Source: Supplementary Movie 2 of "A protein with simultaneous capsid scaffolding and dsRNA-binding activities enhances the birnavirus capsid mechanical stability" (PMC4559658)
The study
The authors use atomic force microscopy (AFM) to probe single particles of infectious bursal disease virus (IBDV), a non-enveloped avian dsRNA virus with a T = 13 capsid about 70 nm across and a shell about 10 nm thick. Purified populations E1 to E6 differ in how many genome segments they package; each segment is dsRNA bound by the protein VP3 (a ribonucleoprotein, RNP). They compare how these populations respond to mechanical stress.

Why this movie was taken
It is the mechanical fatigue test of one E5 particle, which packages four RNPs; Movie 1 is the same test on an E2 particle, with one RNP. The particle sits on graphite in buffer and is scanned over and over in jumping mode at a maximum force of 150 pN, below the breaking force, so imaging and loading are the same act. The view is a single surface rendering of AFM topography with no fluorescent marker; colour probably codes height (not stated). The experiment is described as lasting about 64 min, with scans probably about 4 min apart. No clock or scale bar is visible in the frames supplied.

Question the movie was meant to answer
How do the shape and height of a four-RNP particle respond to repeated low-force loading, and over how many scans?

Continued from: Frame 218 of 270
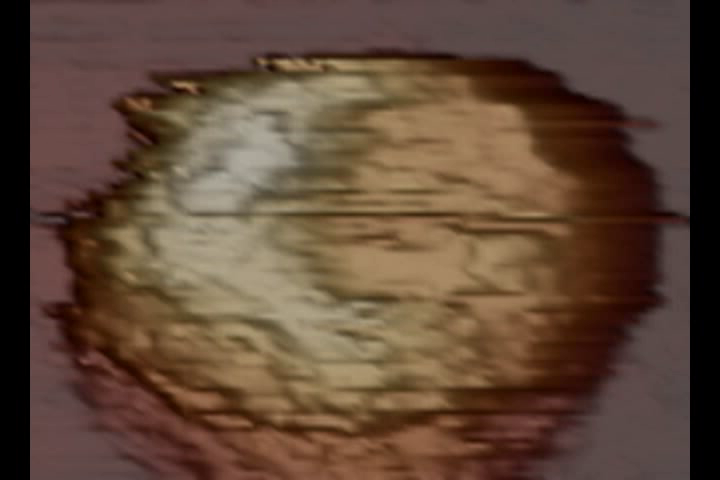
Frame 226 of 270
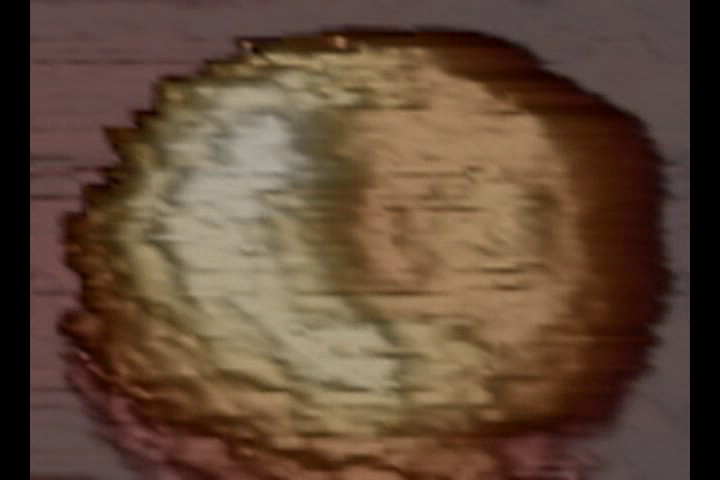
The virion's damage changes little in depth over this one new scan, but the gap becomes better defined: the floor remains a broad plateau far above the graphite, and the surviving shell forms one continuous curved ridge beside it. The border between them is cleaner and crosses many scan lines, so it is probably a real broken edge where poorly held VP2 has been removed or pressed down. The floor also reaches a little farther into the near side, although drift between scans could account for part of that, and the tip of the far arm retreats again.

The floor reads lowest at the ridge's foot and slightly higher toward the open side, as if packed material, perhaps RNPs, bulges there; remaining shell or tip shape could give the same profile. The crooked raised patch is not retraced, so it was probably loose material or a tip effect. The near arm reads high and reaches a little farther, but the ridge's peak does not recover the height lost in the last scan. That loss is therefore more likely to be wear or settling of the shell than a tracing error.

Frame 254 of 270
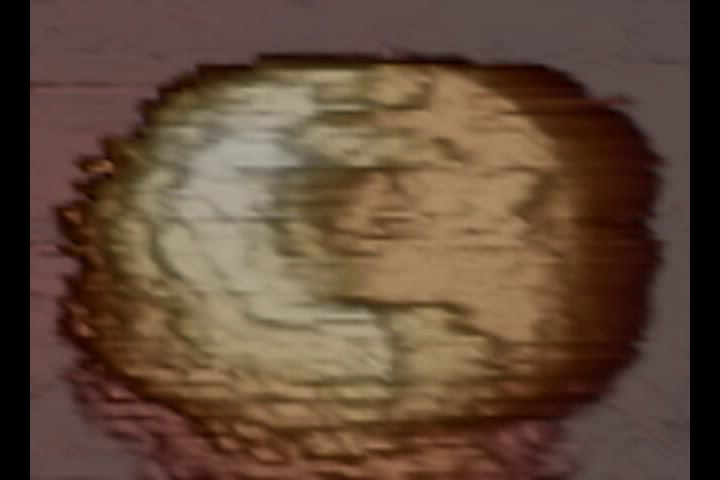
The virion's damage does not progress in depth over this one new scan. The surviving shell still forms a high curved ridge, and the floor beside it remains a plateau far above the graphite, so packed RNPs, or shell pressed onto them, are probably still carrying the load.

What changes is the gap's border. Near the far end, a raised tongue now reaches from the ridge over what was low floor, and the lowest part of the floor shrinks to a small pocket at the ridge's foot. Shell that had been pressed down may have recovered, or the tip may have moved loose VP2 or cargo there; the tongue's straight lower edge follows the scan direction, so a tip jump could exaggerate it. My last note therefore made that broken edge sound too settled.

The virion also looks shorter toward its far side, where its outline is now flat along a scan line; drift during scanning is likelier than lost wall. The knobby apron persists at the near base.

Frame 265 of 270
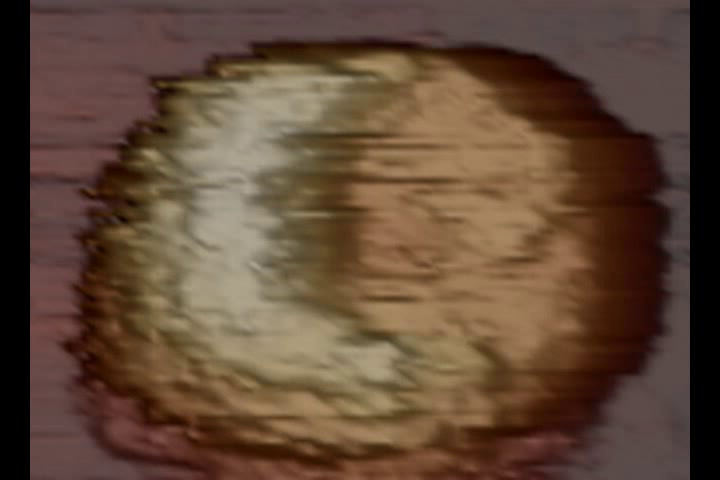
The virion ends the recorded test partly broken but not collapsed: in the one new scan shown, surviving shell still stands as a C-shaped ridge beside a broad floor far above the graphite. The ridge's peak, however, has gone. Its highest point drops by more than in any earlier single scan, while the near part of the ridge reads slightly higher, so the crest is now nearly level and its total high area is unchanged. VP2 at the peak has probably worn away or been pressed down, although a blunter tip could also smooth it.

The tongue at the far end is gone, so that material was probably loose VP2 or cargo moved by the tip, or a tip artefact, rather than shell that had recovered. The low pocket at the ridge's foot is broader again. A lower shelf persists beyond the near arm, so it is probably remaining shell or firmly held material. The far outline is rounded again, which supports drift as the cause of the earlier flattening.

Overall, VP2 contacts failed locally, and the damage spread sideways while the floor sank by stages and then nearly stopped. Packed RNPs may have kept that floor up. In the same test the one-RNP particle was already a low mound by its fifteenth scan, which favours that reading, but one particle of each kind cannot settle it.

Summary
An IBDV virion has a single VP2 shell enclosing its cargo, here four RNPs. In this test, each scan presses the particle many times below its breaking force, so weak contacts between VP2 trimers can fail cumulatively. The movie holds 19 distinct scans; spreading about 64 min evenly puts them about 3.5 min apart. Until about 17 min (frame 74) the shell stayed a closed, high dome while loose protein around it shifted. From about 20–31 min (frames 85–133) the near side read lower scan after scan and the highest point began to fall; tip jumps contributed, and part of the near side later read higher again. By about 35 min (frame 146) a depression had opened in the crown, and the next scan confirmed it. The gap spread sideways and its floor sank in stages, leaving a high crescent by about 43–45 min (frames 181–193). The far arm then retreated while the floor nearly stopped sinking. At about 63 min (frame 265) a C-shaped ridge, its peak newly lowered, still stood beside a broad floor far above the graphite. Something internal, perhaps packed RNPs, was holding that floor up.

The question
The movie answers most of it in relative terms. Shape goes from a closed dome (scans 1–6) to a sinking near side (7–10), a gap (from scan 11), then a ridge beside a plateau (14–19). The height code seems fixed: graphite reads the same throughout, and the one-RNP particle in Movie 1 loses the upper levels entirely. On that code the highest point is steady for six scans, falls through scan 11, changes little to scan 14, declines slowly, then drops in the last scan. The area still at crown level shrinks to about a quarter by scan 13 and then holds. Heights in nanometres cannot be read. In Movie 1, the E2 particle shows a notch at about its ninth scan, but its gap cuts down toward the graphite and it is a low mound among shed pieces by its fifteenth. So the four-RNP particle begins to fail after a similar number of scans but keeps far more of its height. This is one particle of each kind.

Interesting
First, the floor sinks over several scans and then stays nearly level. It may mark loss of the roughly 10 nm shell over packed cargo. Immature adenovirus likewise dropped about 16 nm and then held, whereas mature adenovirus lost its core with its shell [PMC3595926]. IBDV stiffness is listed as 0.35 for a capsid without RNPs, rising to 0.70 with increasing RNP content [PMC13330545]. Confidence: moderate for lasting damage and internal support, low for exposed RNP. Test: measure step height and floor stiffness over many particles of each population.

Second, both particles survive about eight to ten scans before a gap is clear, then lose their edges within a few. Local loss of a few VP2 trimers may be the slow step, and RNPs may matter less for when it starts than for what follows. Confidence: low, from two particles. Test: record onset and collapse scans separately over many particles and forces.

Third, damage opens toward one flank while the opposite crescent survives, and some lowered areas read high again later. The shell may be unevenly supported and partly elastic, but tip forces or drift could explain both. Confidence: low. Test: rotate the scan direction, and rest particles between scans to look for recovery.

